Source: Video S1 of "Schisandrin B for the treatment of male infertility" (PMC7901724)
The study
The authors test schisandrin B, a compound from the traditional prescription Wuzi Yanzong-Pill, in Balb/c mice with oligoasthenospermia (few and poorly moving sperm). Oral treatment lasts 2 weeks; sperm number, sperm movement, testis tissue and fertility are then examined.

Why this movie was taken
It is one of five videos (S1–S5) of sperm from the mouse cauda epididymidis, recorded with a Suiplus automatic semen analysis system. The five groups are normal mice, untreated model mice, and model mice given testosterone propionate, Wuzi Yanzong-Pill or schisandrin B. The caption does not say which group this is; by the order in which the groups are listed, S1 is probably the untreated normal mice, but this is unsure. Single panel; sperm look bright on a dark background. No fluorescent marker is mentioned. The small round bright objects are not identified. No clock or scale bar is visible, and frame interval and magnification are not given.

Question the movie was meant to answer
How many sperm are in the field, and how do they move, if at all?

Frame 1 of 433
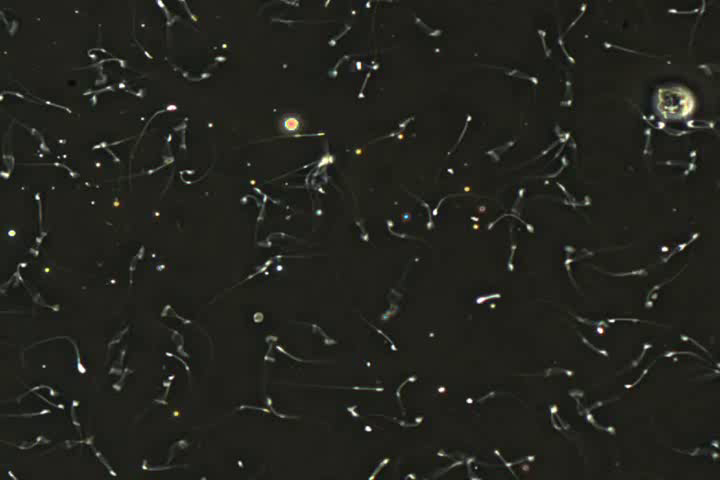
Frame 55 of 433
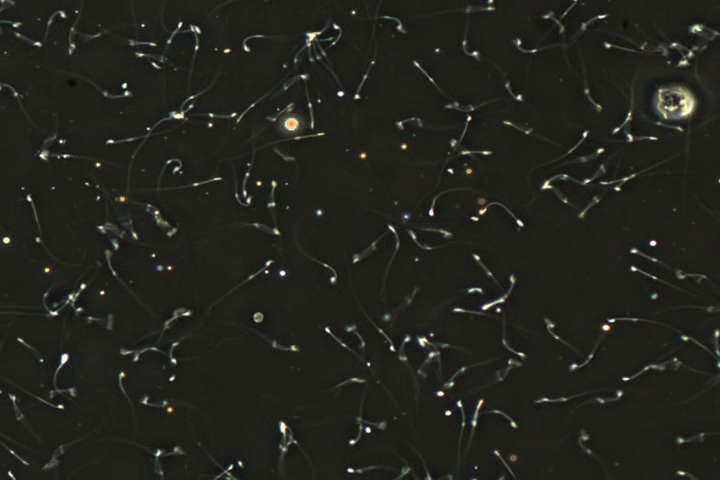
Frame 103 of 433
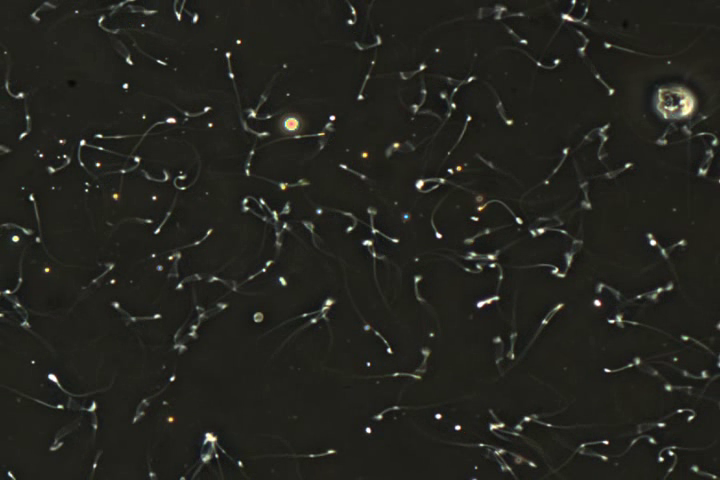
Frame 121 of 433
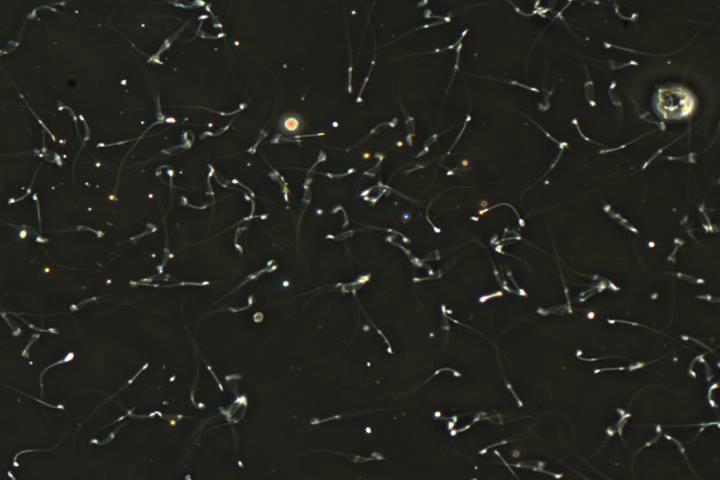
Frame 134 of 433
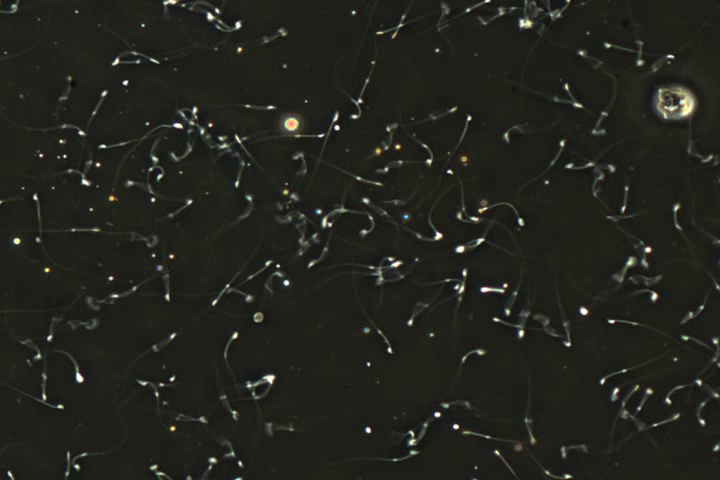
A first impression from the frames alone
The 'inert' bowed sperm slowly rotate in opposite senses, each apparently sliding head-first along its own arc. Seen: the notes call both cells rigid and passively nudged, but the close-ups show cumulative, directed change. The curved cell's head points down-left in frames 1-62, down or down-right in frames 87-134, and right by about frames 297-358. The head is also displaced rightward, with a small retreat around frames 383-395. The arched cell's head end stays near one place while its tail end swings from beside the head (frames 38-134) to above it (frames 297-334), a clockwise turn of very roughly a right angle. Both keep their curvature. Inference: each rotates the way a bowed body would if it crept forward along its own curve, and the two handednesses differ, so a common vortex or stage motion cannot explain both. One reading is weak or distal-tail beating too small to see, meaning the cells are nearly arrested rather than dead. The other is that a rigid curved body is rectified into one-way rotation by random hits from neighbours, as known for asymmetric objects in baths of active swimmers.

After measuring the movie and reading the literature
Two bowed sperm turn irregularly, probably pushed passively
Two non-beating bowed mouse sperm in one movie turned in opposite directions by about 106 and 133 degrees, but irregularly and not clearly beyond chance, and two similar cells in another movie turned against the proposed head-first rule, so passive buffeting by live neighbours is the likelier, though untested, cause.

Two tests that would settle the cause are missing: contact along the whole faint tail of the curved cell was not scored, and viability or weak distal beating cannot be seen in this footage. What follows separates what is seen from what is inferred.

Seen: most sperm swim fast, but two bowed, non-beating cells lie loosely above the rod-shaped body. The same two can be followed throughout, without splices or stage drift. Arc fits give a counter-clockwise turn of about 133 degrees for the curved cell and a clockwise turn of about 106 degrees for the arched one, so the opposite senses are real, 2 of 2.

The proposed head-first creep holds less well. Only 1 of 2 cells, the curved one, advances head-first (about 51 px; the arched cell about 5 px). The arched cell turns mainly in two bouts (frames 181-231 and 373-401), both with swimmers close, and drifts back between them. Curvature is not kept: in frames 64-78 the curved cell coils, then springs open with a head jump of about 20 px, while a swimmer pair passes close to its faint tail. Elastic loading is my inference; one slow active bend is the alternative.

Direction is not clearly beyond chance: sign-flip tests give p = 0.07-0.19, though the test is weak. In S5, 0 of 2 loose bowed cells of the curved cell's handedness obey the rule; they turned tail-first by 49 and 35 degrees, with imperfect tracks. Overall 2 of 4.

Contact: larger steps accompany nearby moving material in both cells, modestly, and the arched cell turned 70 degrees in contact frames against 8 in quiet ones. Several measurements go against me. The curved cell made more net turn in quiet-scored frames (87 degrees) than in contact frames (57). It turned 15 degrees in its net sense in a clear window, though it advanced only 2 px. The rod-shaped body turned 212 degrees with p = 0.02, on a gapped track.

The best reading is passive buffeting of flexible, dead or arrested sperm: likely for the arched cell (about 85%), less sure for the curved cell (about 60%), where weak activity remains open. This applies to these cells, not to bowed sperm in general. The nearest paper opened shows swimmers displacing colloids in collision-driven jumps; rectified gears are known too but rectification is not shown here. Only the example is new. Figure 2, the supplement and the text read do not discuss these cells. The finding is ordinary.

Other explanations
1. Weak active bending or near-arrest, mainly in the curved cell (about 18%). For: coil-and-release in 64-78, +51 px head-first advance, more net turn in quiet-scored than contact frames, -15 deg in 268-318. Against: no regular beat in kymographs, only +2 px advance in 268-318, swimmer pair beside the tail during the coil. Distal beating below detection not excluded. 
2. Shape-driven rectification of random hits (about 7%). For: 2 of 2 S1 net turns have the predicted sense; the rod turns too. Against: 0 of 2 S5 cells have it; block p=0.07-0.19; the sample is too small to exclude a weak bias. 
3. Bulk vortex or stage motion (about 2%). For: none measured, though local flow was not mapped. Against: opposite senses in close neighbours, static specks. 
4. Different sperm substituted (about 1%). Against: continuous frame sheets. 
5. Tracking artefact for the net turns (about 1%). Against: turns are plain in raw frames and medians.

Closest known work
Nearest opened: PMC11509676 (passages): colloids in a quasi-2D layer of motile bacteria show random walks interrupted by jumps from near-field collisions and pushing. Same: a passive object moved in bouts by swimmers. Differs: spheres and bacteria; no bending or orientation. Left as new: only the example, i.e. two flexible bowed sperm among live sperm. 
PMC13086583 (opened, passages): summarises that asymmetric gears in bacterial baths rotate persistently in a geometry-set direction while symmetric ones fluctuate. Analogue of the rectification reading; persistent rotation is not shown here. 
PMC12751016 (abstract only): E. coli noise bends magnetic filaments. 
PMC10723115 (abstract only): theory of tracer motion from separate swimmer encounters. 
PMC11560130 (abstract only): mouse sperm standstill; a route to arrested cells, not rotation. 
My searches found no paper on dead sperm turned by live sperm; they cover titles and abstracts of open papers only.

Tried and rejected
Threshold blob tracking failed for the curved cell (330 of 433 frames lost). First arc fit lost the curved cell after about frame 244 and the arched after about 397; replaced by bounded, re-anchored fits. Rejected by the data: stage drift, splicing, cell substitution, constant curvature, steady creep in the arched cell, and a universal head-first rule. Not run: whole-tail contact scoring for the curved cell, significance of the S5 turns, tracking in S2-S4, local flow mapping. Not possible from this file: viability, high-speed distal tail imaging. No time or length scale is given, so values are per frame and px.

